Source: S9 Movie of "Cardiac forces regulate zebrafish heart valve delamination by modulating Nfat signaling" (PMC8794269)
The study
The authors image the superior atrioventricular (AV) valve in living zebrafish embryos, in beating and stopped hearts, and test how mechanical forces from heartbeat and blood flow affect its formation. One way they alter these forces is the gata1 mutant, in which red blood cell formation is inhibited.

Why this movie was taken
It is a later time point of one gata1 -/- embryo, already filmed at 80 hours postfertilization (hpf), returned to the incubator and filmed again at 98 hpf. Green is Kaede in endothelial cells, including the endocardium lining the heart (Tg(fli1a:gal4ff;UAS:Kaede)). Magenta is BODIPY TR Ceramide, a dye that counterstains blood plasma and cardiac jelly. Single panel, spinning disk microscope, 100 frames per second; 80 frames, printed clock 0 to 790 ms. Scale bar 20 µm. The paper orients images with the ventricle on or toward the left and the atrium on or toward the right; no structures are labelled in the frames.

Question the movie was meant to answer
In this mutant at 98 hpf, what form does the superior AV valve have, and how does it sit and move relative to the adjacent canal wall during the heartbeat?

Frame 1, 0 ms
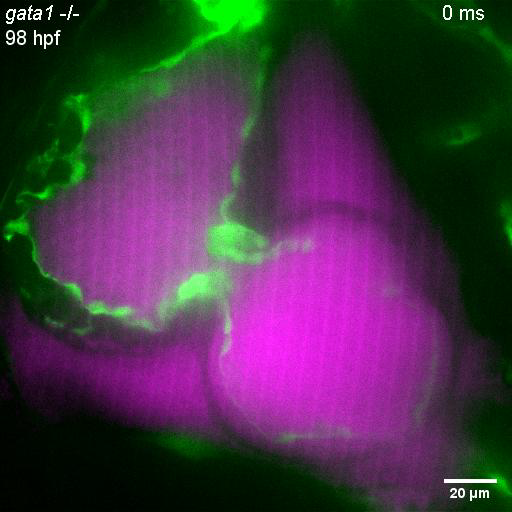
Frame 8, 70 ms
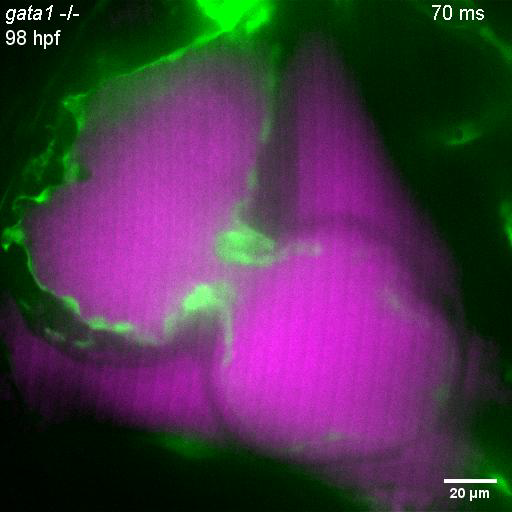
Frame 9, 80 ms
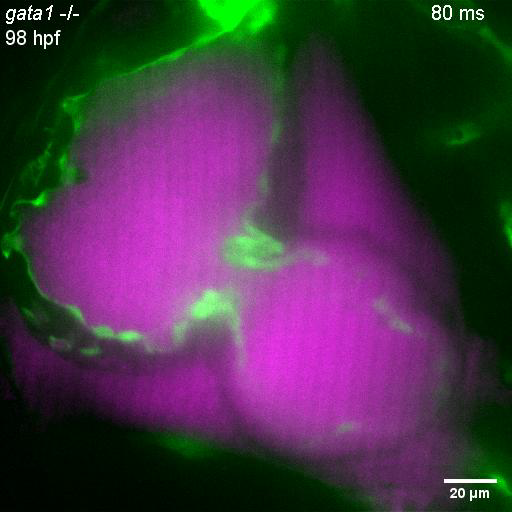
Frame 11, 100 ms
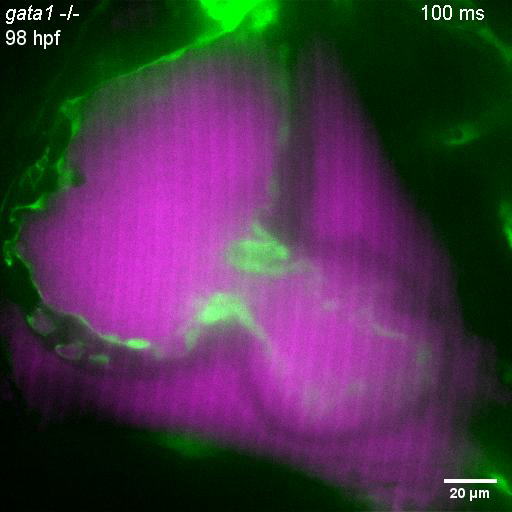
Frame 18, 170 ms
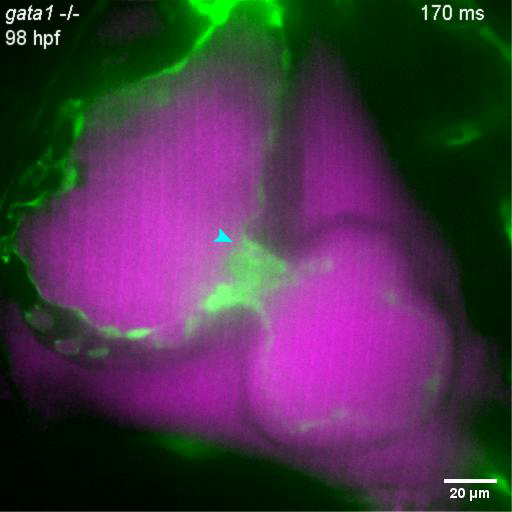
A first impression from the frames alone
The notch may be pulled open by ventricular stretch instead of pushed open by flow. Seen: as the atrium empties, the band tip stays on the canal wall, joined to ventricular endocardium that is being displaced by filling. The rounded luminal mass parts from it and leaves a notch facing the ventricle. Inference: atrium-to-ventricle drag on the mass should push its free side toward the ventricle and tend to close this notch. Tension along the attached endocardium, or rotation of the mass, is a simpler cause. If so, wall strain as well as shear could load the delamination site. Local vortices cannot be excluded because flow is invisible.

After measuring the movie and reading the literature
Valve notch opens as valve and wall turn
In one mutant fish heart a small gap behind the thick valve opened in both filmed beats as the atrium emptied, while the wall strip beside it turned; the nearby heart lining was not seen to lengthen, but what force opens the gap was not tested.

What cannot be said comes first: no one cut the endocardium, traced the flow or tracked the valve in 3D here, so the force that opens the notch is untested. All measurements are from one embryo, one slice and two openings, with hand-placed landmarks.

The superior valve in this gata1 mutant is a thick mass against an oblique strip of canal wall, hinged at its atrial end. The reader saw a ventricle-facing notch open between them as the atrium empties. It is real, in 2 of 2 beats: frames 9-15 and 46-52, one 370 ms beat apart, reaching 19 and 20 square micrometres. The strip tip stays on the wall, joined to endocardium displaced by filling.

The reader offered endocardial tension or rotation. Rotation of the strip is seen: 23-24 to 51 degrees in both beats. The tip is carried 10 micrometres across the attached endocardium, with almost no shift along it. The stretch of lining nearest the tip shortens during tip excursion, from 20.1 to 16.4 and 20.3 to 17.7 micrometres. These count against simple in-plane tension beside the tip.

Several measurements do not help that reading. Near-tip lining is back near baseline at the notch maximum. A segment farther up lengthens in both beats. The strip itself lengthens by about 8-15 per cent late in the opening. Apparent counter-rotation of the mass depends on the mask and persists when the notch is nearly shut. At closure the ventricular wall keeps about 70 per cent of its displacement, but the tip keeps only about 45 per cent, and the inferior cushion is pressing on the mass. Tension is therefore less likely, not refuted.

Flow is also open. The mass is hinged upstream, so drag need not close the notch, contrary to the reader's argument.

At 80 hpf the same embryo, not yet split, shows comparable carriage of the attachment by eye and no clear notch, although a dim shoulder could be a shallow one. This suggests that wall motion reveals an existing split. In three other embryos the gap looks widest with the valve closed; here its mouth is then nearly shut. That contrast is by eye, with different ages, and S7 also shows a small earlier notch.

The paper reports this gap in this embryo and says pressure and stretch cannot be ruled out. I found no gap kinematics in the parts opened, nor in passages of three other papers. Fig 6, S10 and S14 were not opened. The finding is an already reported gap with a modest motion description that leans toward rotation.

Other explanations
1. Tension along the attached endocardium (the reader's first option), about 15%. Against, 2 of 2 beats: tip motion is across that sheet; the near-tip arc is not longer than baseline in the opening phase. For: the next segment up lengthens in 2 of 2 beats; the band lengthens 8-15% late; the near-tip arc is not short at the notch maximum. Out-of-plane strain was not measured.
2. Flow or pressure, about 22%. For: opening coincides with atrial emptying; the mass hinges upstream and points downstream, so drag need not close the notch. Against: nothing measured; no tracer, so untested.
3. Out-of-plane passage of a standing notch, about 8%. For: one slice, atrial lining defocuses. Against: smooth opening and closing in 2 of 2 beats.
Closure: the inferior cushion touches the mass from about frame 14, which could mask stretch dependence.

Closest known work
PMC8794269 (source; opened at passages): same gap, same embryo, and the caveat that stretch may matter; what is left is only the single-slice motion measurement. PMC13025464 (2026 review; passages opened): shear, strain and pressure are coupled, and strain modelling of AV valves is called for; no notch kinematics in the passages. PMC9839778 (passages opened): shear and pressure-induced endocardial stretch as drivers of valve formation. PMC11346936 (medaka; passages opened): ventricular endocardial wall strain, not the valve hinge. PMC2773122 and PMC4894956: search abstracts only.

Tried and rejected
Valley depth along a perpendicular to the band: locks onto internal dark spots when the mouth is shut. Atrial edge by intensity gradient: unstable in emptying; kymograph and magenta signal used for phase instead. Total endocardial arc as a strain test: weak, fixed end rows. Mass axis as proof of counter-rotation: withdrawn, mask-dependent. The drag-closes-the-notch argument: not compelling, the hinge is upstream. Occluded half of S6 as a reduced-flow test: no split visible there.

